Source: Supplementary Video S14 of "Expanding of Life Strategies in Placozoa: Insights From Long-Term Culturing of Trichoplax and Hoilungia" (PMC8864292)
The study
The authors keep four kinds of placozoans (small, flat marine animals without organs) in culture for years on algal mats or rice grains, and describe their body forms, feeding, behaviour and non-sexual reproduction.

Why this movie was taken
Two kinds of small rounded body appear in these cultures. "Swarmers" are small juveniles made by vegetative reproduction; "spheres" are spheroid structures that can separate from a parent animal. Earlier papers used these terms inconsistently, so one of each is shown here. Two grey-scale panels: left, labelled "sphere", a free-floating sphere; right, labelled "swarmer", a swarmer. The images look like transmitted light (possibly DIC), with no fluorescent marker evident; the method is not stated for this movie. The species is not stated (probably Trichoplax adhaerens), nor is any treatment. No clock or scale bar is visible in the frames seen, and frame interval and relative magnification of the panels are not given.

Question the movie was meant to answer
How do a sphere and a swarmer compare in surface, interior and any movement?

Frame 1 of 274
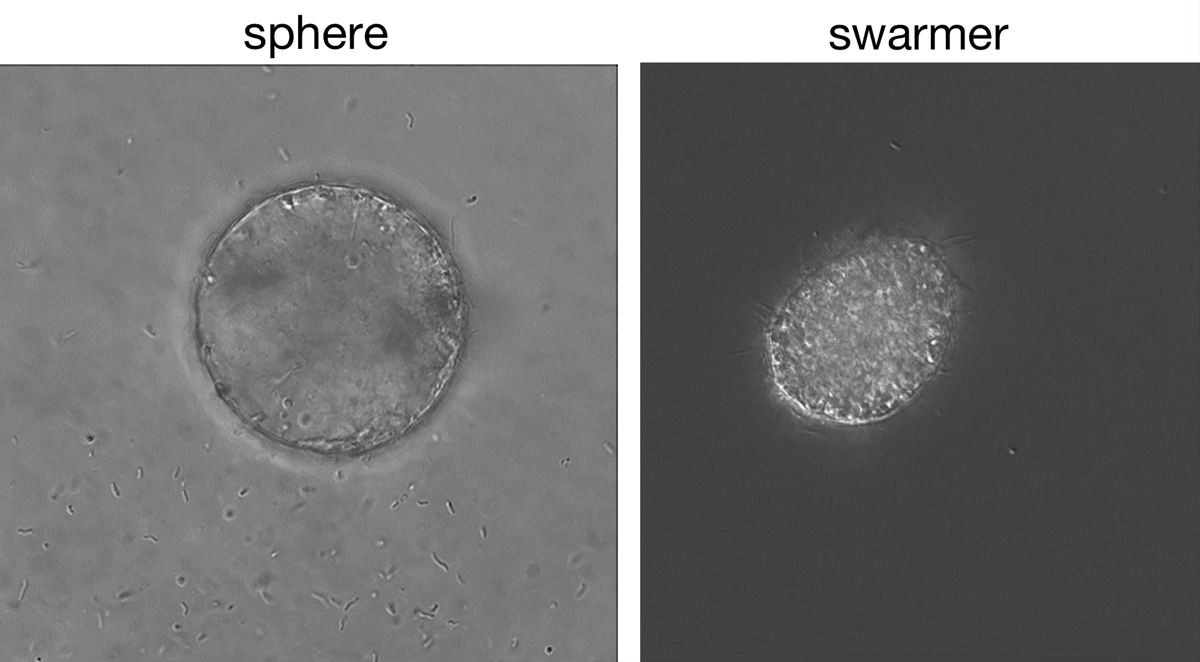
Placozoans are among the simplest animals: a thin upper epithelium and a thicker lower epithelium, both ciliated, enclose a loose layer of fiber cells. In other work, lower-surface cilia carry the crawling animal while its gland and lipophil cells help digest algae. With no muscles or synapses known, cilia and contractile epithelial cells produce movement. The two bodies here are alternative rounded products of such a parent, and the comparison tests whether they share a build and whether their cilia are active.

The sphere now appears to be a closed, thin-walled vesicle. Its refractile cellular material is concentrated in a narrow rim, while the interior is smooth with a few scattered granules, which suggests a largely fluid-filled cavity. Tension in the wall or internal pressure would explain its nearly circular outline. Small rods around it are probably bacteria.

The swarmer is oval and packed with refractile granules and short, radially oriented elements near its edge, consistent with a compact juvenile dense with cells, though surface texture and interior overlap in this optical view. Fine hairs project from its margin, most likely cilia on epithelial cells. A single frame cannot show whether they beat, and the panels' unknown magnifications rule out comparing sizes.

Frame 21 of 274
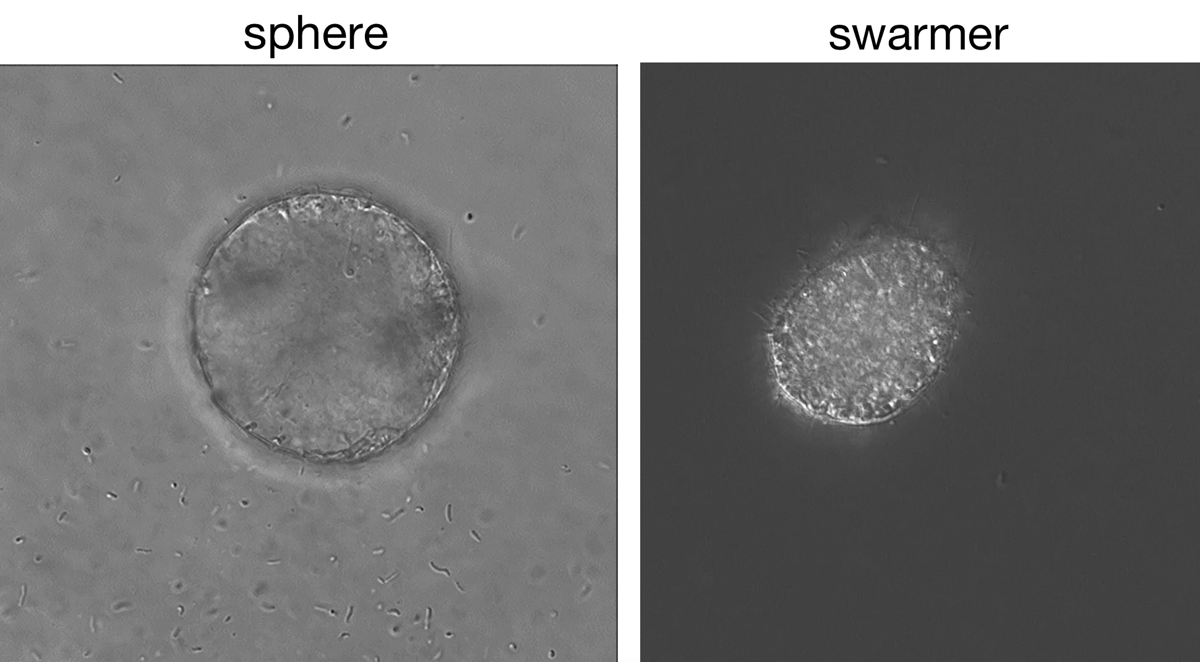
The swarmer's surface looks active while its body holds shape and place. The fine hairs at its margin lie at different positions and angles from before, as expected if cilia are beating, although the sampling cannot resolve a stroke. Beneath them the same granules, including a bright rod near one flank, keep their places within the unchanged oval outline. Their small changes in brightness fit a slight focus shift, so the body shows no clear rolling. Nearby particles on different sides drift past it in much the same direction, which favours bulk water movement over flow driven by its cilia.

The sphere shows no clear swimming or in-plane rotation. It drifts slightly in the same direction as the surrounding bacteria, so it is probably being carried passively. Some inclusions fade while others sharpen, suggesting slight tilting or a focal change. One rounded inclusion appears to hang from a thin thread and moves with the sphere, so it is probably tethered to the wall, perhaps a cell or cell process. Fine hairs also occur along the sphere's rim, so a probably ciliated surface is not unique to the swarmer.

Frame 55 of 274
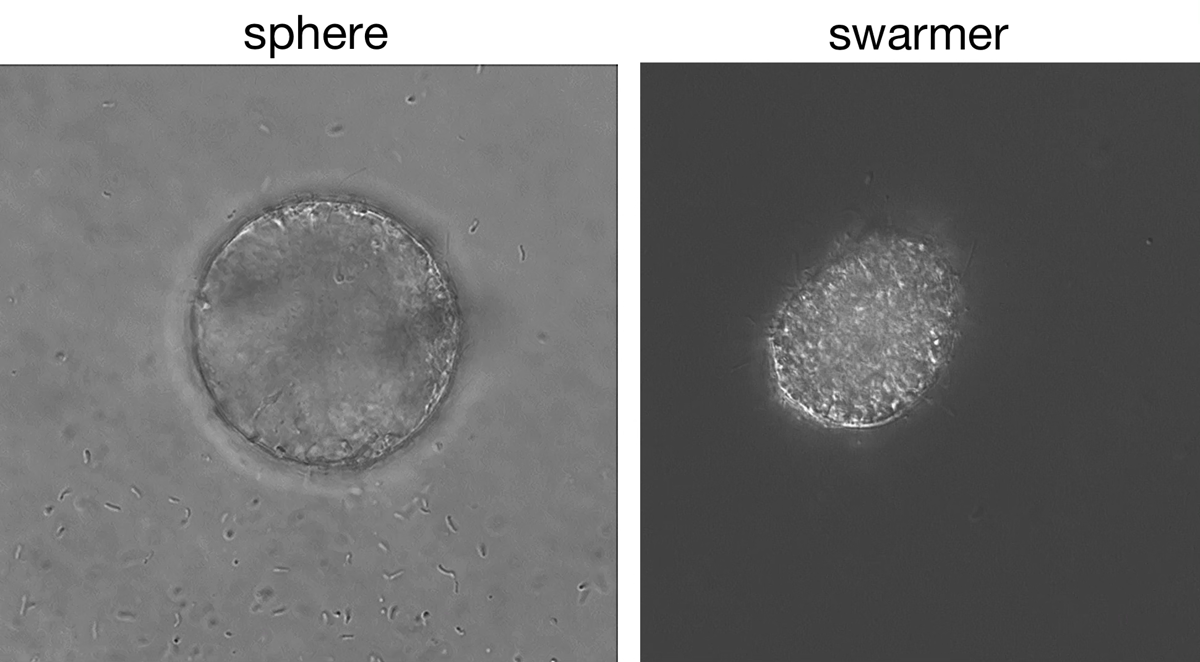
The sphere now turns slowly, by only 1 to 3 degrees. A bright patch on one side of its rim and landmarks on other sides all shift counterclockwise around the body, beyond a slight drift that stalls by the end of the interval. A long hair on its outer surface, first pressed against the rim, arches up around frames 33 to 39 and then stays raised. It is probably a cilium, though an attached filamentous bacterium lifted by passing water would look similar. Such hairs might supply the weak torque, but water shear could too. The rounded inclusion swings about 8 degrees around the centre, further than the rim landmarks, and its thread is no longer clear. It may lie at another depth on a tilting body, or hang loosely enough to swing.

The swarmer keeps its oval outline, position and granule pattern, with the bright rod dimmer but still in place, so its body is not rolling. Its marginal hairs are again rearranged, which makes ciliary movement the simplest explanation for the change at its surface. Particles on different sides move the same way, favouring bulk water drift over ciliary flow. The swarmer does not follow, so it may be resting against a surface.

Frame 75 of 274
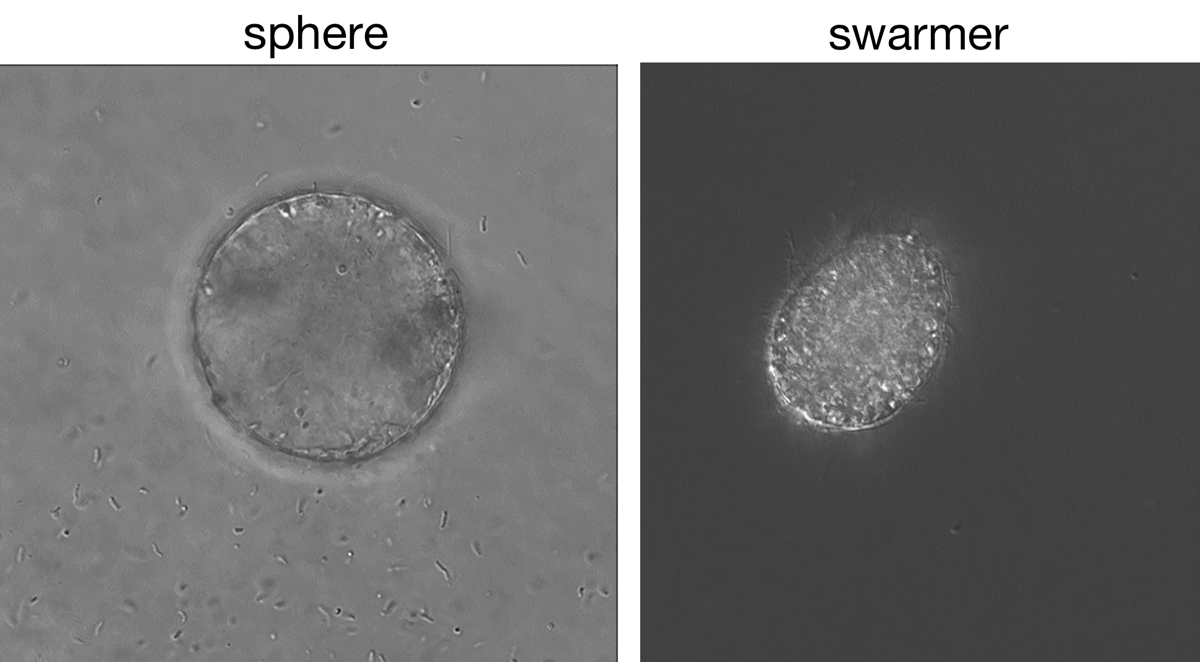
The swarmer begins to turn after holding one pose, and this brings its layered build into clearer view. From about frame 66 its long axis swings roughly 4 degrees counterclockwise while granules at its edge are partly replaced, so it both rotates and rolls a little. Refractile granules now ring a finer-textured core, so it probably has a granule-rich outer cell layer around a denser-looking but less refractile interior; a focus shift could contribute. Its profile narrows by only about 1 percent, gradually rather than as a twitch, so a turning ovoid explains this more simply than epithelial contraction. Long hairs come into view on one side, while others lie flatter along the opposite margin and keep changing angle, consistent with beating cilia. Most particles around it still share one heading, so no ciliary current is evident.

The sphere pauses and then, in the last images, reverses its drift, moving further than the bacteria nearby, so it is not simply being carried by the water; weak ciliary propulsion is possible. The long hair on its rim stays raised until about frame 72 and then fades toward the surface. The rounded inclusion moves with the body, and the changing texture near the rim suggests slight tilting. The cavity still looks sparse.

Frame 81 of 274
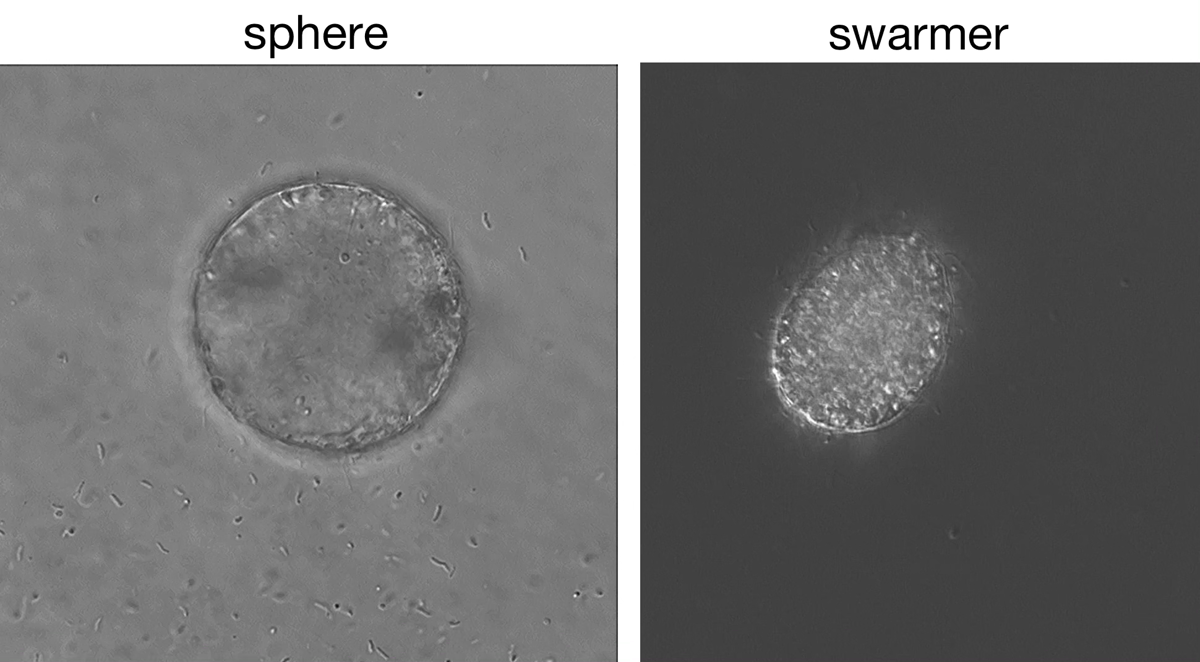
The sphere is now moving relative to its surroundings, more clearly than before. It advances opposite to its first drift by about 8 percent of its radius while keeping its round outline, and it turns back clockwise by about a degree. Bacteria just behind follow about half as far, and those beside it less still, as expected if the body carries or pulls adjacent water along. Weak ciliary propulsion is possible, but one long, straight hair on the rim barely changes, so not every projection is beating vigorously. Another long hair, bent at its base, comes into view on the opposite rim beside a rounded cell bulging inward from the wall. Local water shear remains an alternative. The sphere's apparent steps come from repeated images, not jerks.

Threadlike strands reach inward from the sphere's wall, probably processes of fiber cells or stretched epithelial cells bordering the cavity. In other placozoan work, fiber cell processes are the internal link between the two epithelia (PMC8639732).

The swarmer pauses in its new pose: its granule pattern and long axis hold, without a twitch. Its marginal hairs change angle again, with one now lying along a flank, so the cilia move while the body does not. The nearby particles share a general heading at different speeds, as drift would produce.

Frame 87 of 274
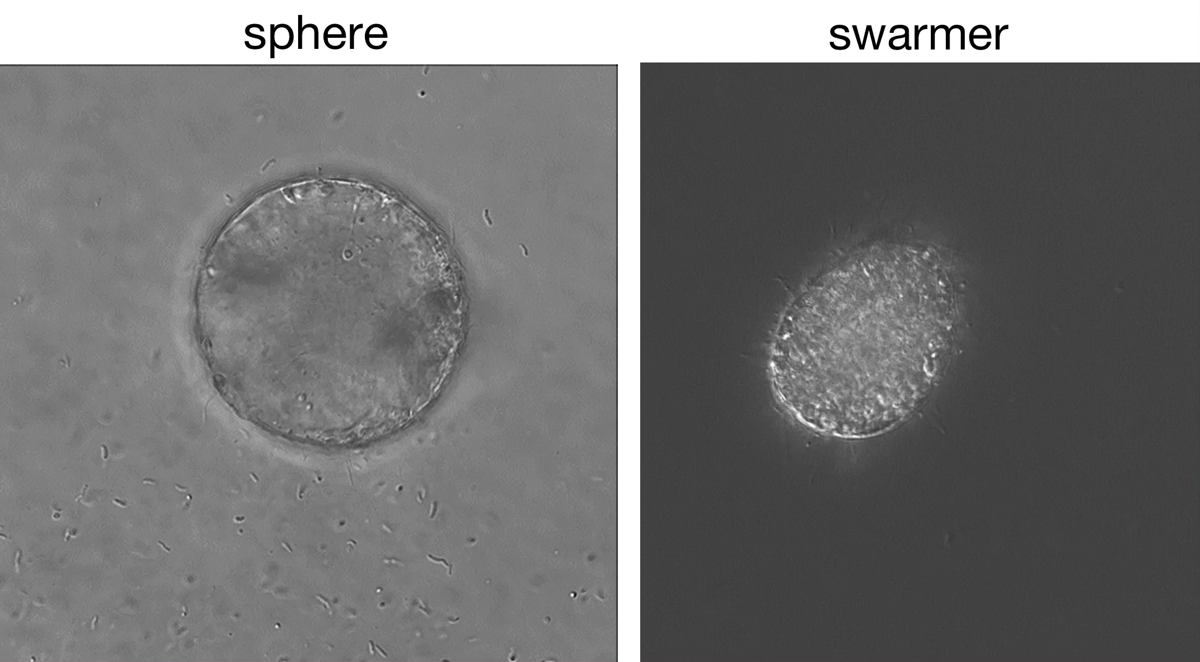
The swarmer now swings back and rolls at its fastest so far: its long axis turns clockwise by about 8 degrees within three successive images, and its far end softens out of focus. Bright granules on one flank stay almost in place while those on the opposite flank are replaced, and a refractile, loop-shaped inclusion comes into view there. The body may therefore be rocking about one side, perhaps held by contact, rather than spinning evenly around its long axis. Because one side changes more, slow local reshaping by contractile epithelial cells is an alternative, though the body does not shorten. The long hair lying along the changing flank is lost from view, while others stand out on the opposite flank, consistent with ciliary movement. The swarmer also shifts in the same direction as nearby particles, so it is not firmly fixed.

The sphere keeps creeping in its recent direction but more slowly, without added rotation. The long hair that appeared on its rim extends further outward, still bent at its base. A faint inward strand is visible between the wall and the rounded inclusion, which modestly strengthens the tether idea.

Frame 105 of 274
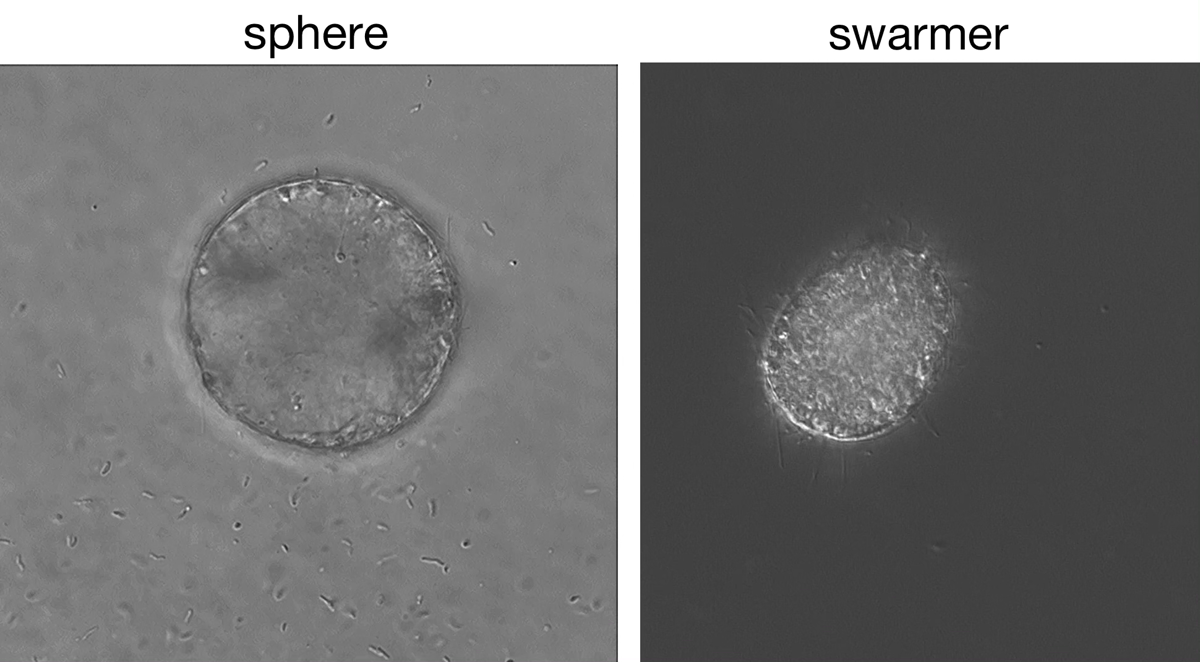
The swarmer completes its turn and settles, so more of its cell pattern can be followed. Its long axis swings a further 6 degrees or so clockwise until about frame 99, then rocks part of the way back. A bright pair of granules beside one flank stays recognisable and most of the nearby granules persist, while the loop-shaped inclusion opposite fades gradually, as expected from slight further tilting or a focal change. The body also creeps in the same general direction as the surrounding particles but less far, so passive drift probably contributes.

Its surface projections now differ in behaviour. Hairs on one flank and at the far end bend and change angle, consistent with ciliary activity, whereas several long ones near the opposite end come into view and then stay almost straight. Those may be resting or stiff cilia, or projections touching a surface, so not every marginal hair need be beating.

The sphere changes course: its advance stops and it slides sideways while turning clockwise by about 2 degrees. Particles on two sides slide the same way but the denser bacterial field hardly does, so sheared water could carry it. The long bent hair on its rim straightens outward and then begins to fade. A thread between the wall and the rounded inclusion is now clearer and moves with both, strengthening the tether idea, probably through a cell process crossing the cavity.

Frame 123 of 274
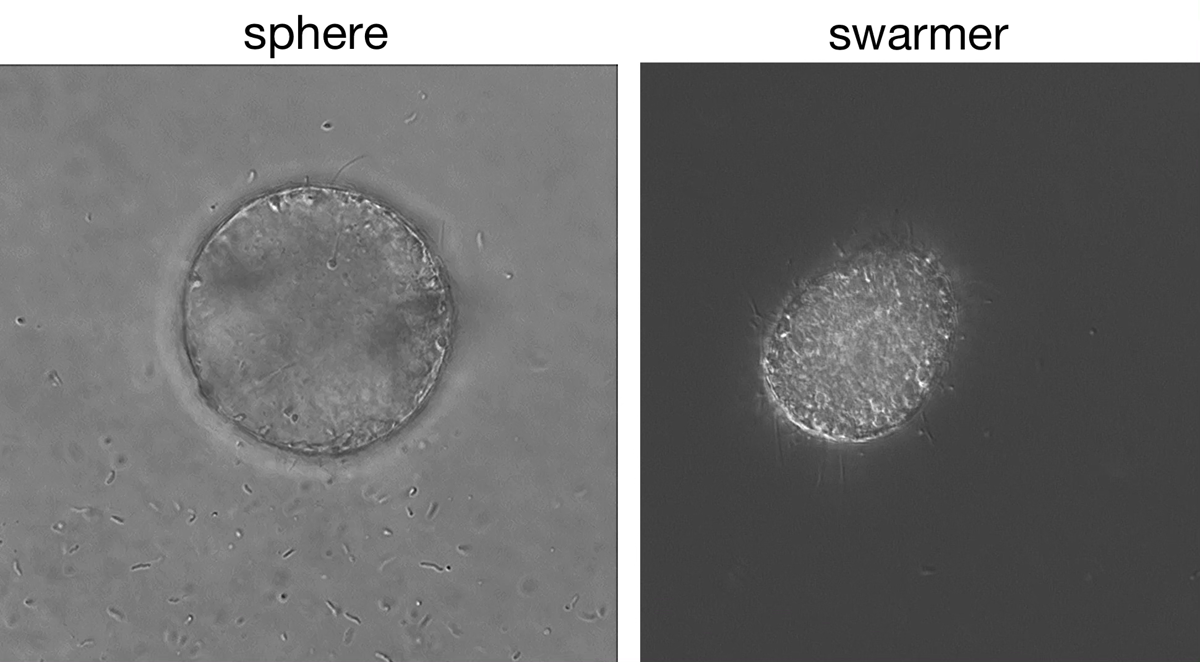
The long hair on the sphere's outer surface rises again: from lying against the rim it swings outward over several successive images, about frames 114 to 123, into a curved arc. It had stood raised at the same place earlier, so this is a repeated change of posture. It is probably a cilium on the outer epithelium, though an attached filamentous bacterium lifted by the water is possible. The straight hair on the adjoining flank stays nearly rigid, and the bent hair on the opposite rim is lost from view, so no coordinated beating crosses the wall. The sphere keeps creeping and turns slightly counterclockwise. Particles on its far side travel much the same way, while many in the denser bacterial field move less sideways; sheared water therefore explains its motion at least as well as cilia do.

A fine strand also sharpens across the sphere while a nearby granule changes contrast, as slight tilting or a focal shift would produce. It could be a process in the cavity or a cilium on the near wall. The tethered inclusion still moves with the body.

The swarmer stays almost in place as particles drift past. Its bright pair persists while granules opposite are replaced, again favouring rocking. Hairs on the far end and one flank change angle; those at the opposite end remain straight.

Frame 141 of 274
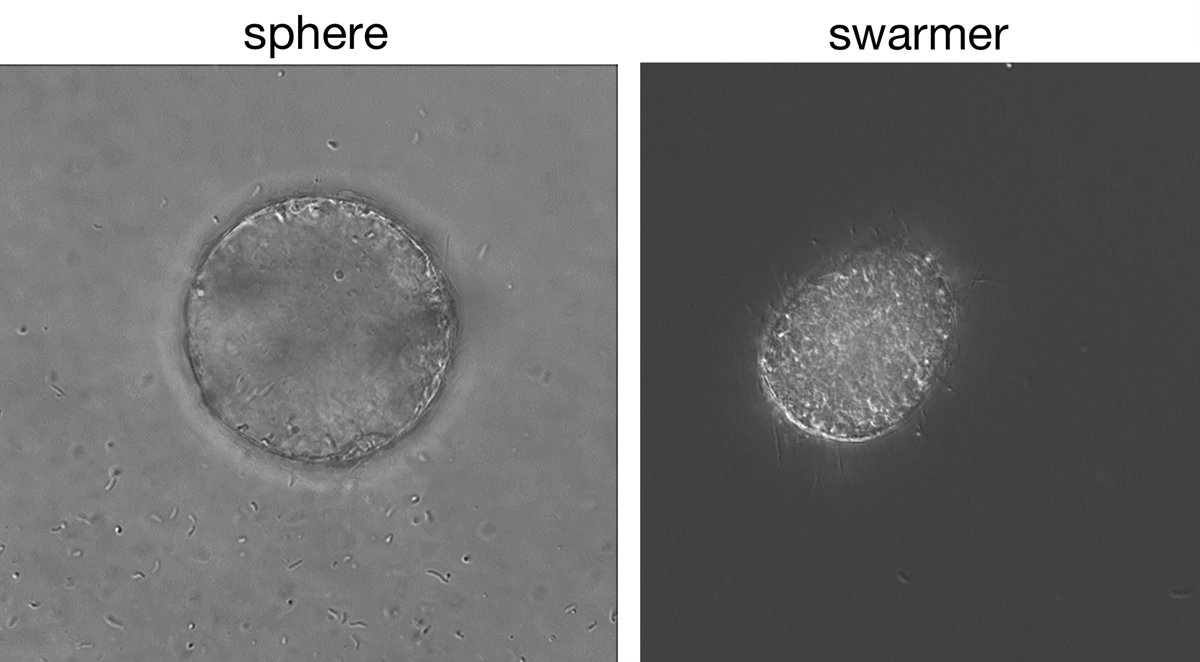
The long hair on the sphere completes this second swing: it leaves its raised arc, sinks over several successive images and lies flat against the rim again by about frame 135. The slow rise and fall, repeated at one site, fits a slow or intermittently active cilium better than a rigid projection, although passing water could bend an attached filament the same way. The drift around the sphere turned sideways as the hair sank, which keeps passive bending in play. The straight hair on the adjoining flank still barely moves, so I see no coordinated beating that would drive swimming.

The sphere's creep is mostly shared with its surroundings. Free particles on every side move the same way, and one beyond the hair-bearing rim moves further than the sphere itself, so passive drift looks likelier than propulsion. The inclusion swings back by several degrees relative to the rim, roughly half its own width, while its thread fades and returns. Either it hangs loosely from the wall or it lies at another depth on a slightly tilting body; the blurring of the strand across the body favours some tilt or focal change.

The swarmer keeps its shape and place as particles drift by. Its granule pattern changes little and hairs at its far end shift, while those opposite stay straight, so patchy ciliary activity on a nearly settled body is the best reading.

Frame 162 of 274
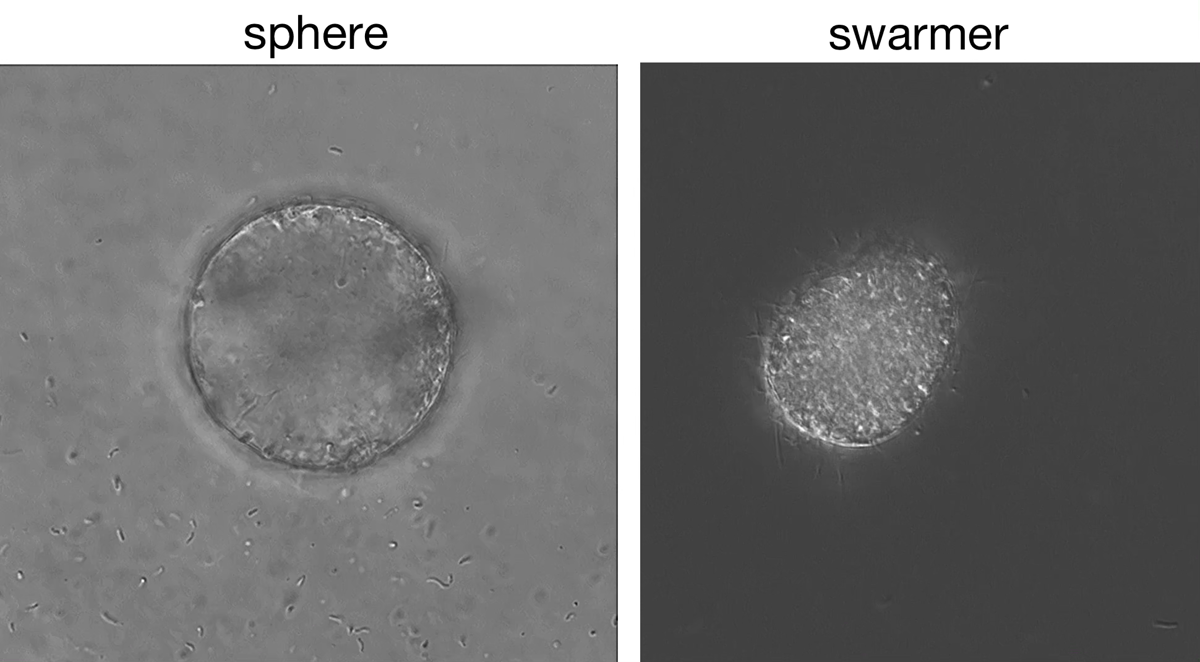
The sphere is probably tilting slightly as it drifts, bringing a different part of its lining into focus. Two rod-like strands sharpen gradually just inside the wall, and rounded bodies become clearer along the neighbouring rim, while the pocket-like cell cluster there loses definition. These are probably cells and processes lining the cavity, though a focus change alone could reveal them, and bacteria lying against the wall could look like the strands. The tethered inclusion softens into a hook continuous with its thread. It follows the drift but shifts a little the other way from the rim, which turns counterclockwise by only 1 to 2 degrees. The sphere and nearby free particles move the same way, so this again looks like passive drift. The long hair stays flat throughout.

The swarmer slowly rolls or tilts further: its far end softens while a bright granule emerges on one flank. It also shifts slightly along the general drift of nearby particles, but much less far, so it is either weakly held or moving in slower water. Hairs near the opposite end, where several had stayed straight, now include short bent ones, consistent with local ciliary activity or with tilting exposing other cilia.

